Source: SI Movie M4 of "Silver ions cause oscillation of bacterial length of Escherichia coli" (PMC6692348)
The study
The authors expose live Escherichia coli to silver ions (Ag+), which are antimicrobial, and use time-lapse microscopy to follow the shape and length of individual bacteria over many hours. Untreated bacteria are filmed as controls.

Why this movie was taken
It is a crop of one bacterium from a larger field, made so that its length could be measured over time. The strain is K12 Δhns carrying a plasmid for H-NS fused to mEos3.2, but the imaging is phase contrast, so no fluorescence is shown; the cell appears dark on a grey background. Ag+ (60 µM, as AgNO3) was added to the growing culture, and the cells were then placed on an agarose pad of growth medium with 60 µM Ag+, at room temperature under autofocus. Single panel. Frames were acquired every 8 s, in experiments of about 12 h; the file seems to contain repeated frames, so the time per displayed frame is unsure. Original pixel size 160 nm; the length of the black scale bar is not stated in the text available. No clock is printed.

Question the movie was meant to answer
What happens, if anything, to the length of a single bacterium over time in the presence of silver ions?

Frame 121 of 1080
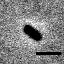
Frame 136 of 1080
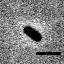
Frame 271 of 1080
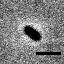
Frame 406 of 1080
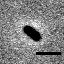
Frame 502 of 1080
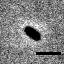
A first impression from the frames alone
The bacterium's length repeatedly rises and falls in silver, with no net growth. Seen: the rod is long near frames 185-216, short at 247-277, long again by 431, short at 502-554, and larger again by 893-940, ending near its starting length without a septum. My notes put the range at about 2.9 to 3.3 µm (roughly 12%). Known: growing E. coli elongates by irreversible wall insertion, and an arrested cell would be expected to hold its length or shrink once. Inference: water and solute balance, and so turgor stretch of the existing wall, keeps changing for hours after growth stops. The background does not predict an oscillation, and a comparison of only the start and end would miss it. One cell without an untreated control cannot attribute this to Ag+.

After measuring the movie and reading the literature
Silver-treated bacterium lengthens and shortens for hours
A single E. coli cell kept in silver ions repeatedly lengthens and shortens by about a tenth over 12 hours without dividing, which is the main published result of this very film.

The tests that would settle the cause could not be run: there is no fixed cell, bead, arrested silver-free cell, wall dye or turgor readout. What can be seen is the following.

The rod in M4 lengthens and shortens repeatedly: 3.27, 2.90, 3.22, 2.84 and 3.16 µm across the named windows, from 3.02 at the start to 3.12 at the end. The trace is the same at three thresholds, with a smoothed range of 0.52 µm against frame-to-frame noise of 0.05 µm. It is irregular: two falls of 11-12 % in 8-9 min, with slower rises.

Focus contributes something: edge widths and halo predict 37 % of length variance. Specks in the field were no clean standard; their apparent size varied as much as the cell's. Yet each fall is 2.0-2.4 px while edges change by under 0.2 px and sharpen; both poles retract and width falls 5 %. The same cell is found in the full field M1 (r = 0.96). Changes in 10 other isolated cells are not shared with it (r -0.21 to 0.08), although their mean slow trend runs opposite (r = -0.63).

In M1, 8 of 11 isolated cells make at least two falls and two rises of 5 %, but only 2 of 11 do so at 8 %. M5 is a crop of the same field. The one untreated cell measured, in M13, grew from 5.08 to 5.77 µm without a comparable fall. This is weak alone: it lasts 80 min, and 51 % of such windows in M4 also lack a drop over 5 %. M3 shows untreated colonies growing.

Turgor is a fair guess, no more. Hyperosmotic shock shortens the wall by a similar 9.6 % (PMC8418109), and recovery can take hours (PMC3325977). But the latter reports mostly a radius change, while here length dominates. Retraction of cytoplasm from the poles and some growth remain possible, and clipped pixels prevent a density test.

The finding is not new. It is the source paper's title, and Fig. 1A plots this movie with the same peaks and troughs. The authors report 24 of 31 oscillating cells in M1, lack of synchrony, untreated controls and no fixed period, and propose a growth-and-damage model. Turgor and width are not discussed as far as my word search shows. The sharp falls that might have been an addition occur at 10 % or more in only 2 of 11 cells.

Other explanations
1. Cytoplasm pulling away from the poles inside an unchanged wall (plasmolysis), about 25 %. For: the dark body is largely cytoplasm; ends retract more than sides. Against: nothing direct; needs a wall dye. 2. Growth alternating with damage (the paper's predator-prey-like model), about 15 %. For: it yields oscillation, shrinkage and growth; slow rises may include growth. Against: length is assumed proportional to products minus damage; no physical route for 12 % loss in 8-9 min is given. 3. Focus or threshold artefact, about 8 %. For: halo r -0.60, edge widths r 0.44-0.53, 37 % of variance; specks vary as much. Against: 2.0-2.4 px falls with edge changes under 0.2 px; same at all thresholds; changes not shared across 11 cells. 4. Tilt of one pole, about 4 %. For: fall 1 is lopsided. Against: both poles retract, width falls, edges sharpen. About 3 % other. Silver as the cause is supported by the authors' growing untreated cells, not by an arrested silver-free control; M13 lasts 80 min, and 51 % of 80-min windows of M4 itself lack a drop over 5 %, so my one control cell is weak evidence.

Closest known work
Nearest: PMC6692348 (opened; the source): same cell, same trace, same claim. Left over as new: only a width change and sharp falls in this cell, and a turgor reading that is untested. PMC3325977 (opened, passages): E. coli shrinkage and slow recovery after one imposed osmotic shock; reversible size change, but no silver, no repeated swings, mainly radius. PMC8418109 (opened, passages): wall strain of 9.6 % on hyperosmotic shock; similar size, different cause. PMC8175758 (opened, passages): TiO2 particles alter E. coli turgor non-monotonically with dose, not in time in one cell. PMC11928028 (abstract only): electrical oscillations in E. coli biofilms; no length.

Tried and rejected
Duplicate or spliced frames: none among decoded frames. Focus alone: unlikely, not fully excluded. Shared movement across cells: my first pairwise statistic (median 0.015) wrongly included merged and bursting cells; redone with 11 isolated cells, median -0.006. Inert specks as a noise standard: inconclusive. Tilt or rotation. Density test: failed, pixels clipped. General fast-fall rule: came out against. M12: touching cells merge and the bar was picked up, so not used.

